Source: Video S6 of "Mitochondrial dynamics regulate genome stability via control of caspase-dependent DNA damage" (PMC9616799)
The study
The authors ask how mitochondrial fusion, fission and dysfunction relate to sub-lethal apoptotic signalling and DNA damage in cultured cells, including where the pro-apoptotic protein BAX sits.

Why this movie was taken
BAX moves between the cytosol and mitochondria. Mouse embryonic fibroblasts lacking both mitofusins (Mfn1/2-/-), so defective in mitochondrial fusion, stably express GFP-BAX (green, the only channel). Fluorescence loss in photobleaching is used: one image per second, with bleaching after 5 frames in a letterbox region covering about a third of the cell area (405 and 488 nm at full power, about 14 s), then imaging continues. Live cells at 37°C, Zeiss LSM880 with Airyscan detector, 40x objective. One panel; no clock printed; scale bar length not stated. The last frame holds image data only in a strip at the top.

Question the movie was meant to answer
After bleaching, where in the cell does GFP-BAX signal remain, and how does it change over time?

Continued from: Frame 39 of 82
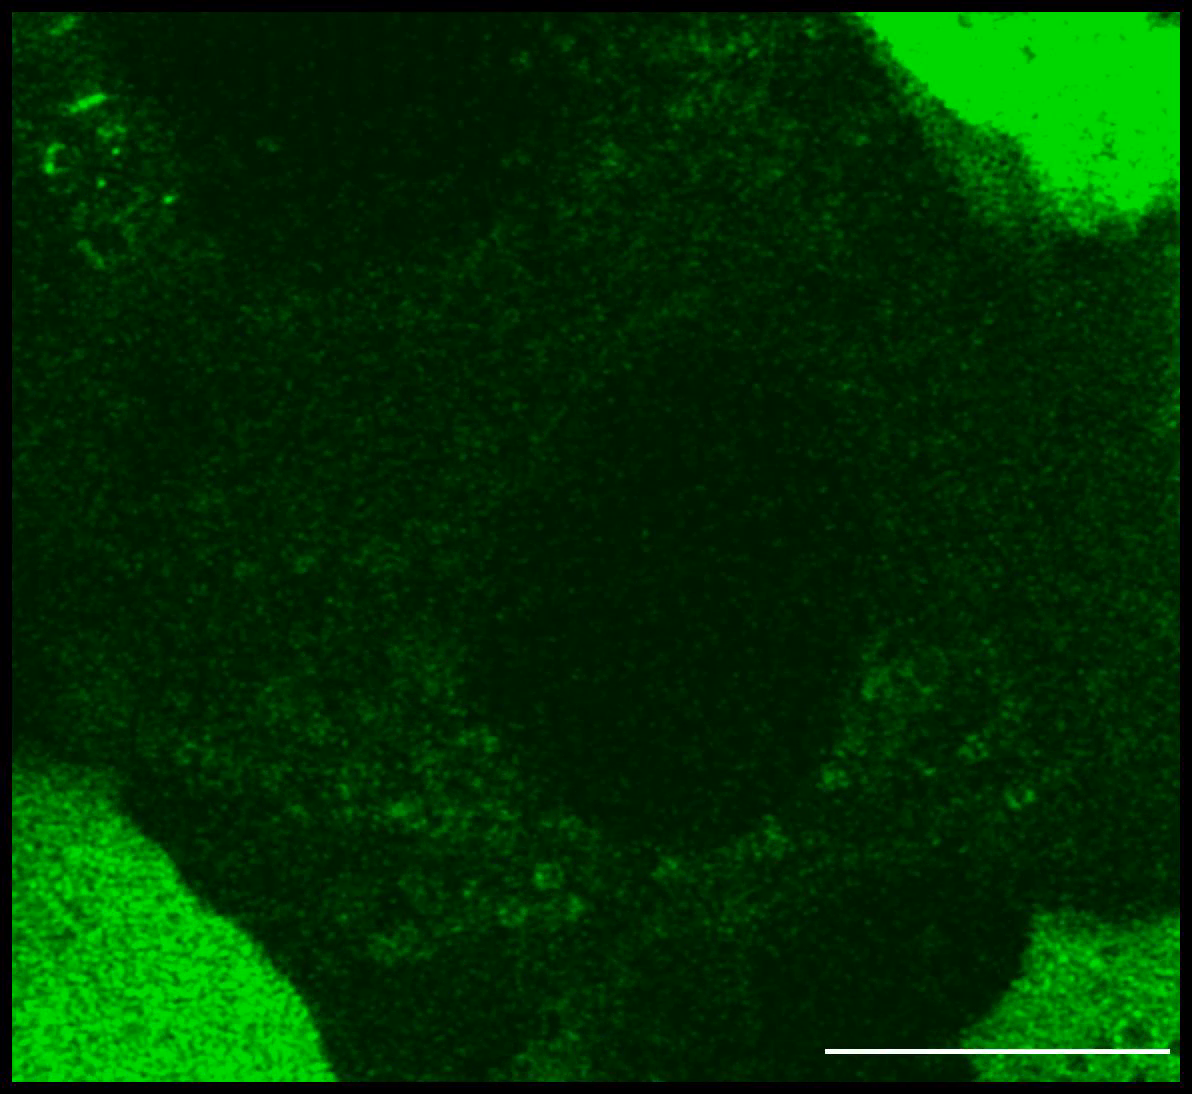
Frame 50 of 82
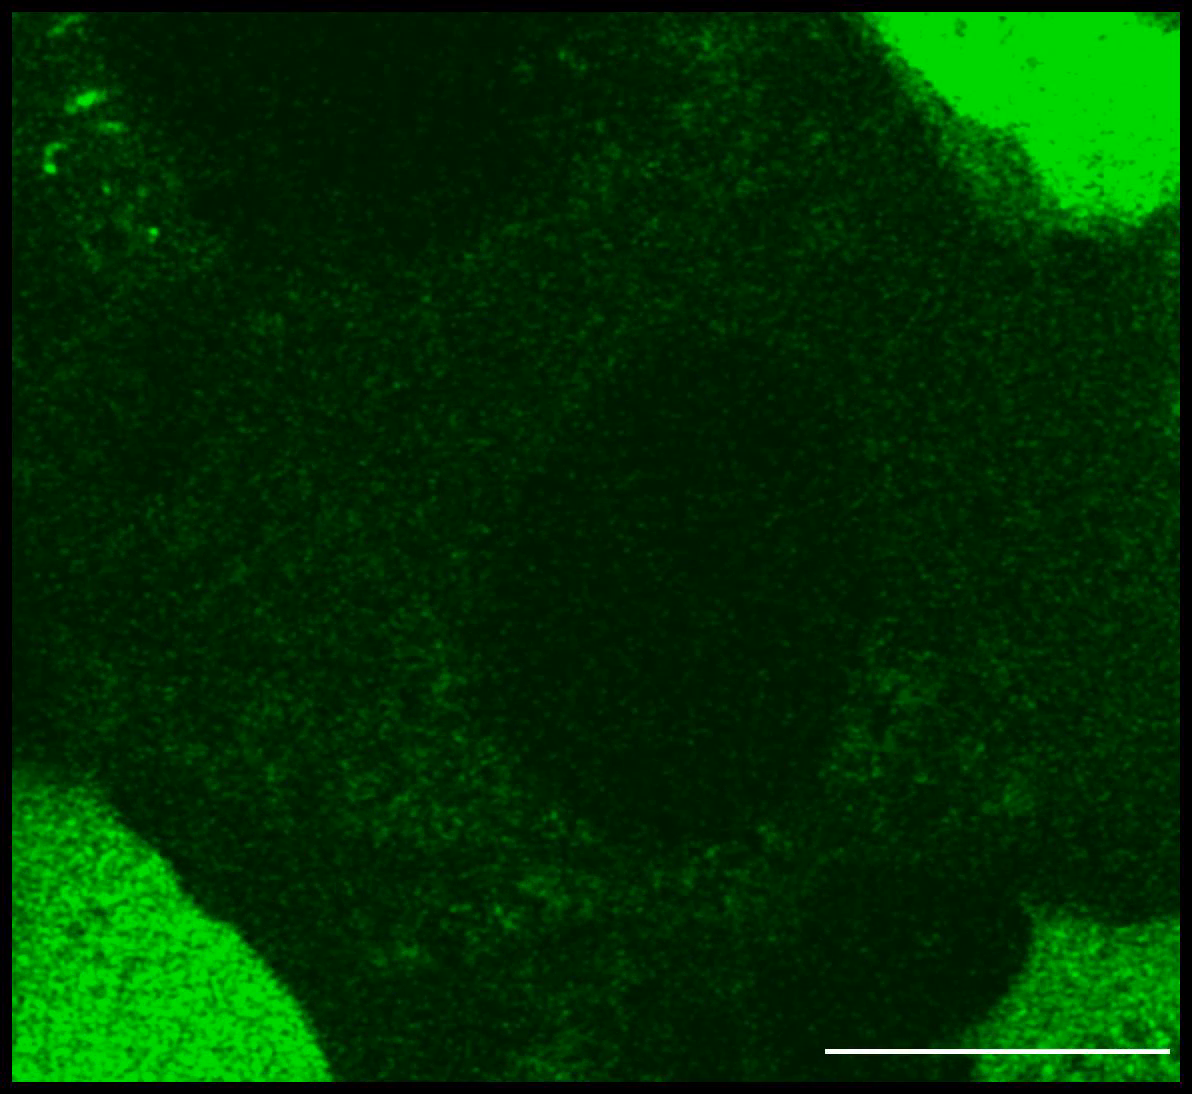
The organelles that held GFP-BAX, probably mitochondria, have given up roughly another quarter to two fifths of what still stood above the cytosol. By now most barely stand out from the cytosolic haze, which has risen slightly. The loss is slow and continuous: small rings below the nucleus could still be made out about four seconds ago and have since dissolved into a mottled pattern. Patches beside and below the nucleus stay slightly brighter than the cytosol, so a small organelle-associated pool remains.

The neighbours outside the bleach, including the unsaturated ones, hold their GFP-BAX, which still argues against bleaching by the imaging light. Most of the pool left by the bleach therefore seems able to exchange over tens of seconds, rather than being fixed in stable oligomers. The probable nucleus stays darker than the cytoplasm but is refilling slowly, to about a quarter of the cytosolic level.

In the dim neighbour, the brightest puncta persist while the large ring reappears and fades again within seconds, pointing to movement through focus rather than BAX loss.

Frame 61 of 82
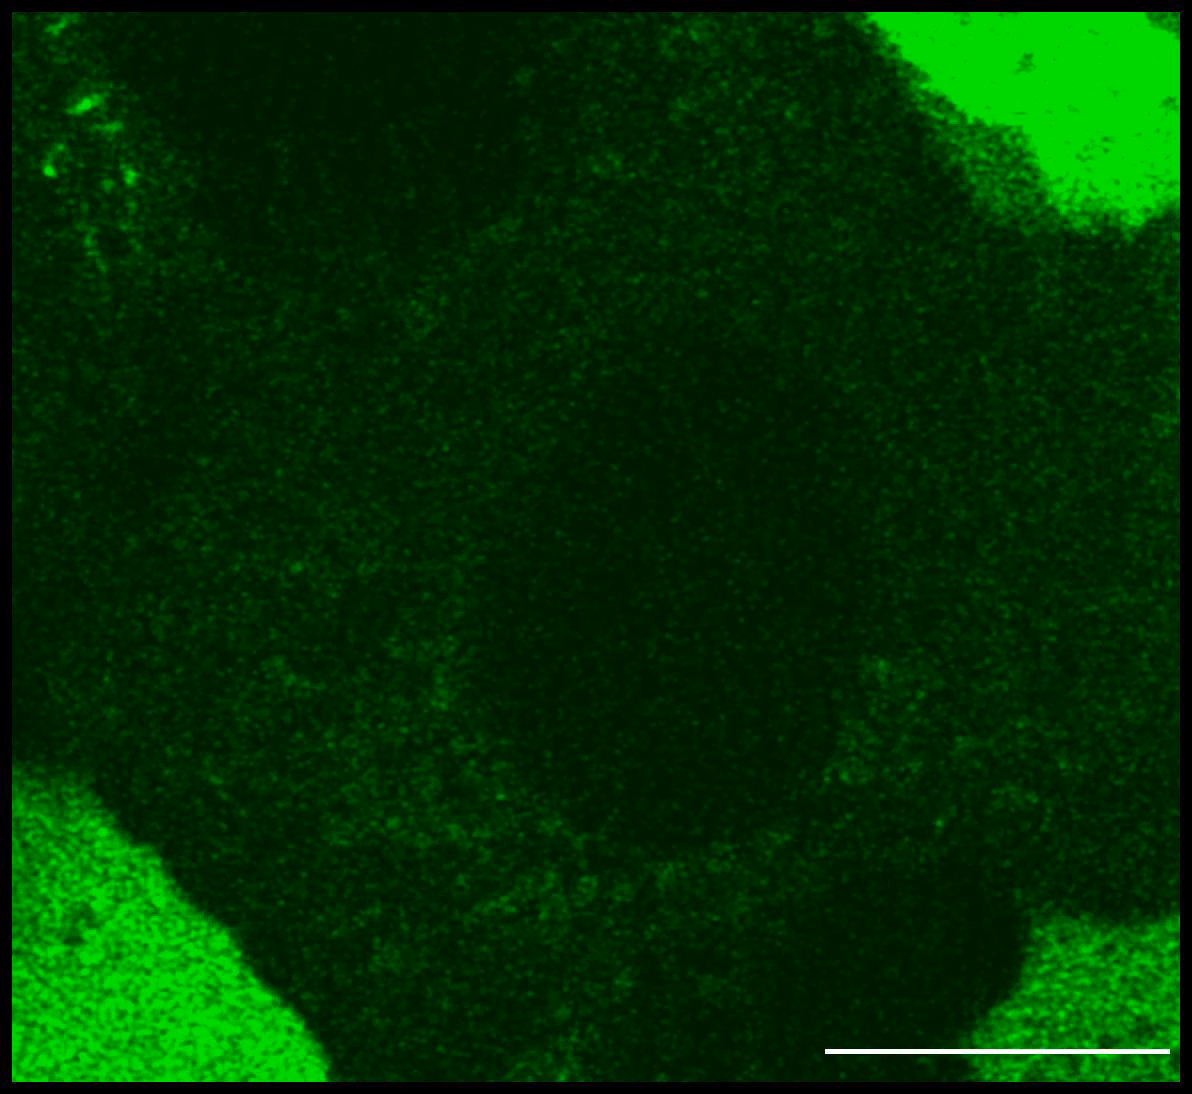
GFP-BAX in the bleached cell is approaching a steady distribution, but more slowly rather than having arrived. Over these 11 s or so, the patches beside and below the nucleus, probably clustered mitochondria, lose a further 15–25% of their small excess over the cytosol, a change too small to judge in single frames. They remain slightly brighter than the haze, which is similar on both sides of the nucleus and nearly constant. Slowing is expected as exchange mixes the surviving fluorescent BAX with the bleached molecules, so that arrivals at the organelles come closer to balancing departures. A small, tightly held fraction could also account for part of the remaining patches, and the signal is too weak to tell these apart.

The probable nucleus stays darker than the cytoplasm but keeps gaining GFP-BAX, now a little under a third of the cytosolic level. The bright neighbours hold their GFP-BAX, although the one beside the lower left cluster draws part of its margin back slightly.

In the dim neighbour, the large ring comes back several times and then appears as a short streak, while a small bright punctum comes and goes nearby. Both fit organelles moving through focus while keeping their BAX.

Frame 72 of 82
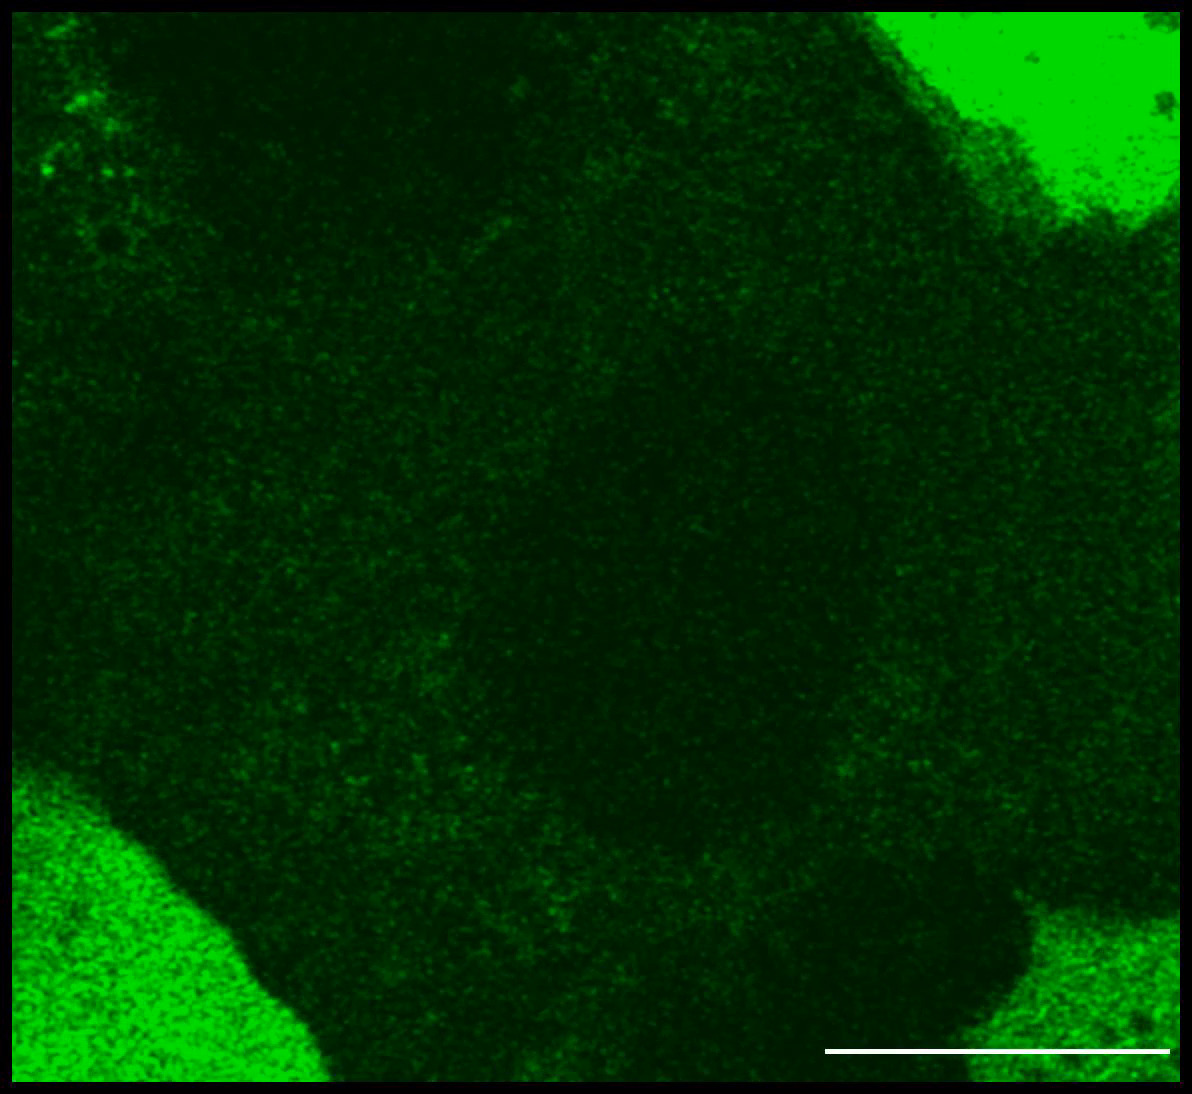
The organelles in the bleached cell release a little more GFP-BAX over these 11 s or so, although the change is hard to see from one second to the next. The patches beside and below the nucleus, probably clustered mitochondria, still stand slightly above the cytosolic haze, but that small excess has dropped by roughly another 15–40%, while the haze itself stays level. This fits the tail of the same exchange, with arrivals and departures coming close to balance, and it leaves less room for a tightly held fraction, though a small one remains possible. The nucleus is still darker than the cytoplasm and gains no measurable GFP-BAX in this interval, so it has not equilibrated with the cytosol or normally holds less GFP-BAX; saturation before the bleach hid which.

In the dim neighbour, several puncta persist, and the large ring is now seen around a centre darker than the surrounding cytosol. BAX is therefore excluded from its interior and lies around its surface, as expected for either a swollen mitochondrion or a vesicle. The other neighbours keep their GFP-BAX, while small BAX-excluding organelles inside them shift or come into focus.

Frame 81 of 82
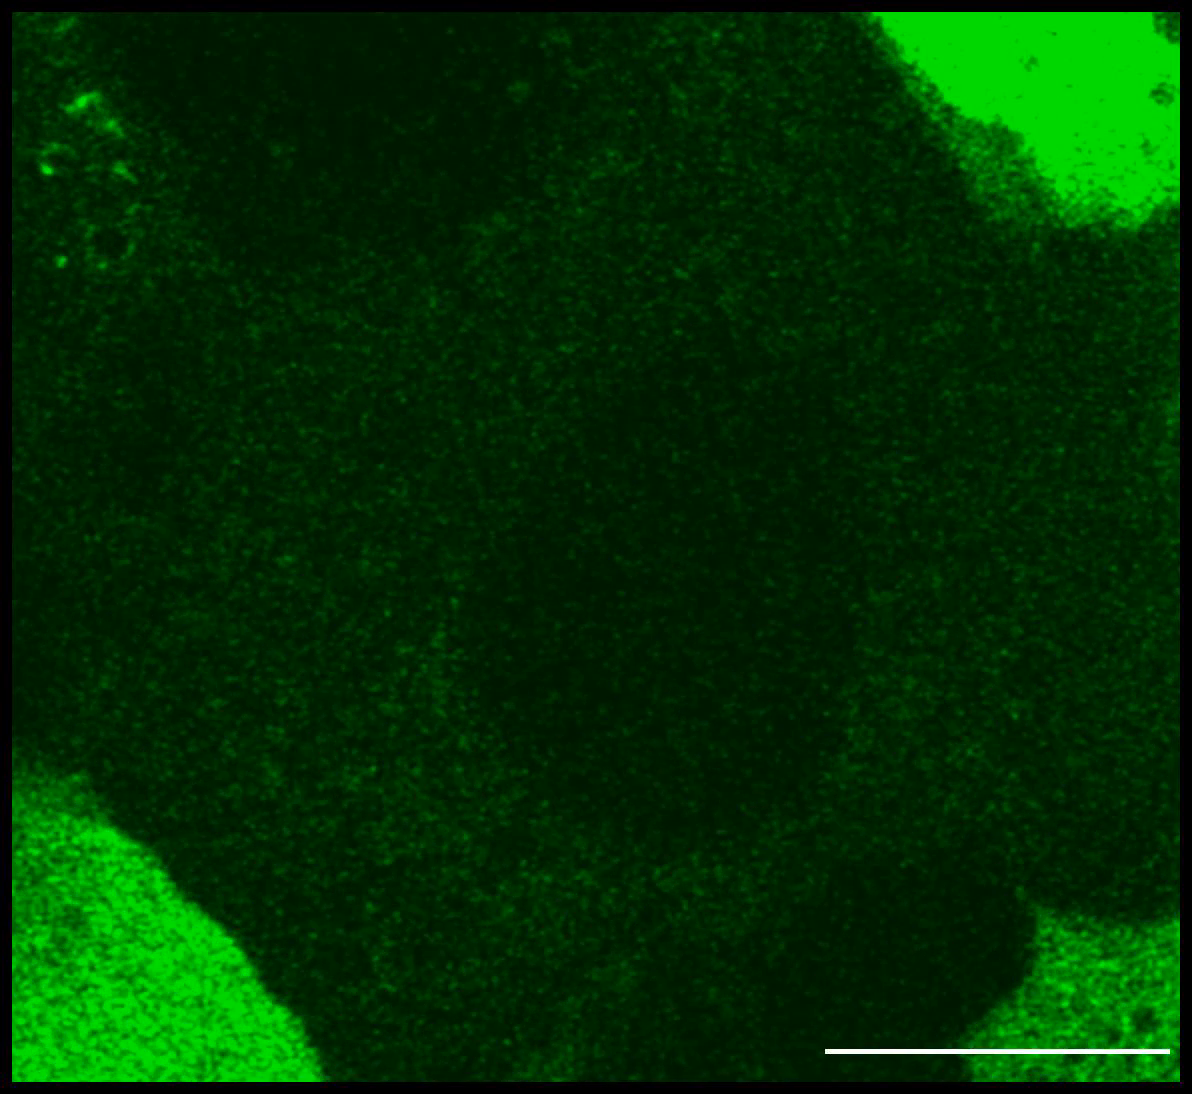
The bleached cell ends close to a steady distribution of GFP-BAX, with little left to distinguish organelles from cytosol. Over these 9 s or so, the patches beside and below the nucleus, probably clustered mitochondria, blend a little further into the haze, ending at roughly 10–15% of the excess they showed just after the bleach. The last step is hardly beyond flicker, so slight continued release or a focus shift would both fit. The nucleus stays darker, at about 30% of the cytosolic level, after slow partial refilling since the bleach.

Across the movie, cytosolic BAX was lost during the bleach, while BAX on small rings outlasted it and then faded with a half-time near 18–20 s in every cluster. In mammary epithelial cells GFP-BAX left mitochondria with a half-time of about 70 s (PMC3594749), so the pool here is not unusually slow to exchange, though cell type and imaging differ. A small fixed fraction cannot be excluded. Without the MFN2-restored cells, this movie cannot say whether mitofusin loss sets that rate.

In the dim neighbour, a bright punctum intermittently opens into a small curved outline, and the large ring is again clear with puncta around it. BAX there lies on organelle surfaces, still either mitochondria or vesicles. The other neighbours keep their GFP-BAX, and no cell blebs or shrinks.

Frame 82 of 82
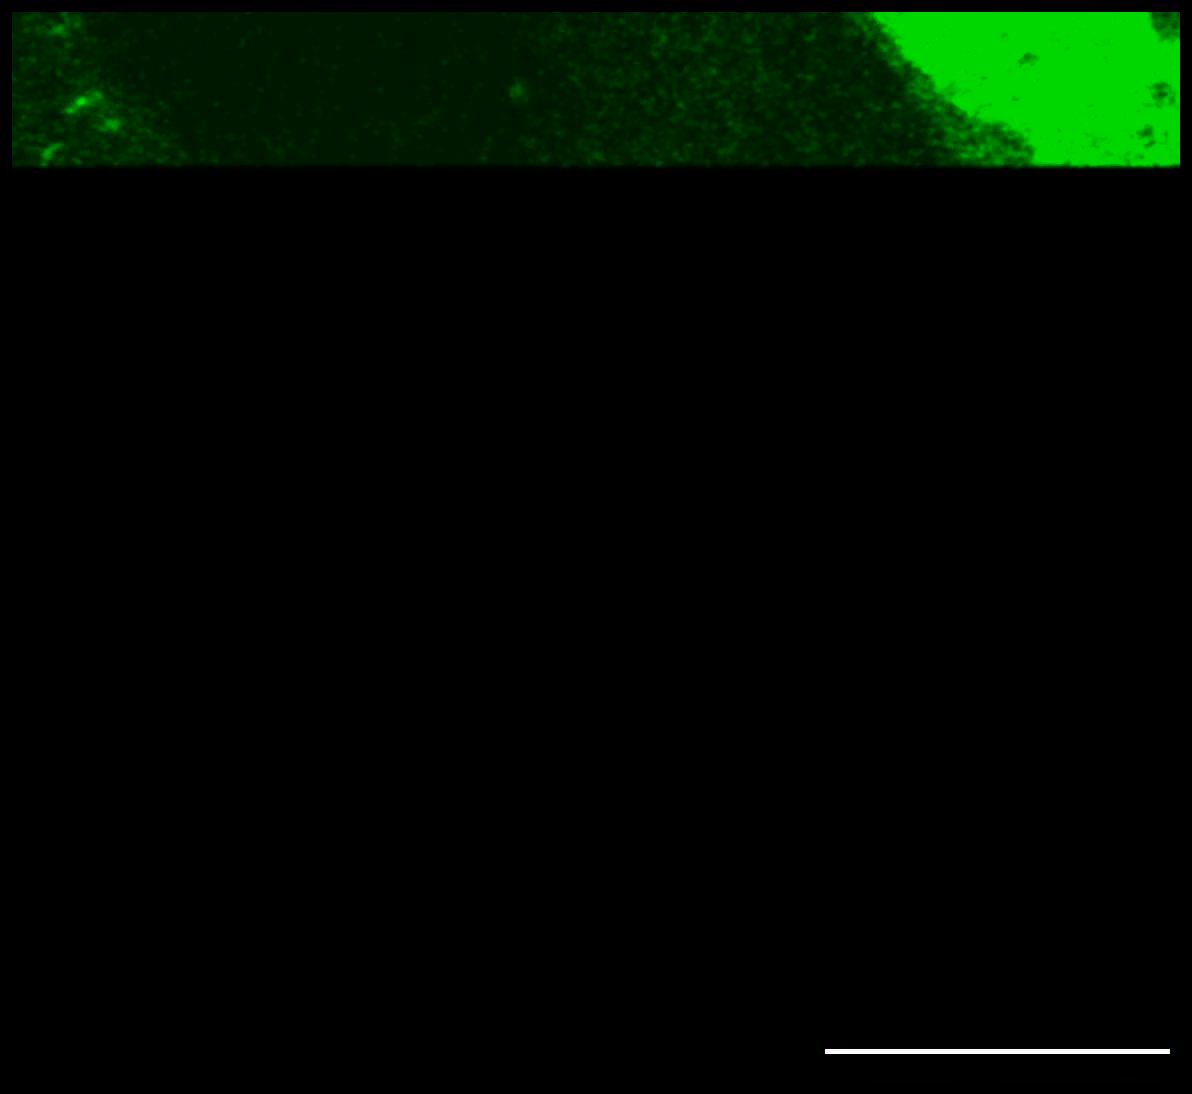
The cells show no visible change in the second or so since the last note, within the small part that can still be judged. The scan stopped early, so the missing area is not a loss of GFP-BAX, and the nucleus and the patches beside and below it cannot be assessed.

In the strip that remains, the dim neighbour keeps its bright puncta in nearly the same places, so BAX is still held on those organelles, either mitochondria or vesicles. The bright neighbour keeps its GFP-BAX, its edge and its small BAX-excluding organelles. The upper margin of the bleached cell carries only the faint cytosolic haze. A small faint spot near that margin appears in both frames and is probably an organelle with a little BAX, though which cell it belongs to is unclear.

The reading of the bleached cell therefore still rests on the last complete frame: most organelle-associated BAX exchanged over tens of seconds, with a small fixed fraction not excluded.

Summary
In healthy cells, BAX is known to shuttle between cytosol and mitochondria, and this movie tests how tightly organelles hold it. Before bleaching (0–4 s), the central fibroblast contained so much GFP-BAX that the signal was clipped, hiding any organelle pool. After the roughly 14 s bleach, it had lost nearly all its diffuse signal, even far from the probable bleached band, so cytosolic BAX moved freely. Small, separate rings outlasted this loss, fitting BAX on the surfaces of short mitochondria that cannot fuse. A dim neighbour, also crossed by the band, lost most of its diffuse BAX too.

The rings then faded smoothly, their excess over the cytosol halving about every 18–20 s in all clusters, above, beside and below the nucleus. A faint cytosolic haze roughly doubled in the first 11 s and levelled off by about 45 s. BAX leaving organelles probably feeds it, but total signal in the visible part of the cell also rose, so unbleached cytosol from out of view probably mixed in. By 75 s only about 10–15% of the organelle excess remained, still edging down. Neighbours outside the bleach stayed within about 5% after it, arguing against bleaching by imaging light. No cell blebbed or shrank.

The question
The movie answers this largely. GFP-BAX remained on clusters of small rings and spots outside the probable bleached band, around the probable nucleus (frames 6 and 17). These faded, leaving a few rings in frame 39 and ever fainter patches in frames 50–81. A thin haze filled the cytoplasm, while the nucleus started empty and slowly refilled to about 30% of the cytosolic level. Most of the retained BAX therefore exchanges over tens of seconds, not slower than the roughly 70 s half-time reported in mammary epithelial cells (PMC3594749), though cell type and imaging differ. Mitochondrial identity lacks a marker, and saturation hides the starting distribution. A small fixed fraction cannot be excluded. Frame 82 is incomplete. The genotype rests on file order, supported by shape: organelles here are small and separate, whereas the companion movie of probably MFN2-restored cells includes short threads. BAX there also fades over seconds to tens of seconds, but one cell each cannot show whether mitofusins set the rate.

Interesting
1. BAX on bright puncta in the dim neighbour showed no loss for 75 s, although that cell had lost about 70% of its diffuse BAX and the central cell's rings faded. These organelles may hold stable BAX oligomers, or the puncta may be vesicles or autofluorescence. Persistence is clear, but the cause is uncertain because this cell was bleached differently. Bleaching it directly, with mitochondrial and lysosomal markers and active-BAX staining, would help.

2. Clusters on different sides of the nucleus lost BAX at nearly the same rate, and the lower rings stayed visible longer mainly because they began brighter. Return to the cytosol may thus be set cell-wide, perhaps by BCL-XL or VDAC2, rather than by each separate mitochondrion. Confidence is moderate, since cluster averages hide single organelles. Tracking single organelles in 3D with a potential dye, with and without MFN2 or BCL-XL inhibition, would test this.

3. The probable nucleus gained GFP-BAX far more slowly than the cytosol, reaching only about 30% of its level in 75 s. Slow passage of a roughly 48 kDa protein through nuclear pores would explain this, but BAX may also normally be scarcer there. The slow rise is fairly certain, but its end point is not. Unsaturated pre-bleach imaging, longer recording, a nuclear dye and nucleus-only bleaching would distinguish these.

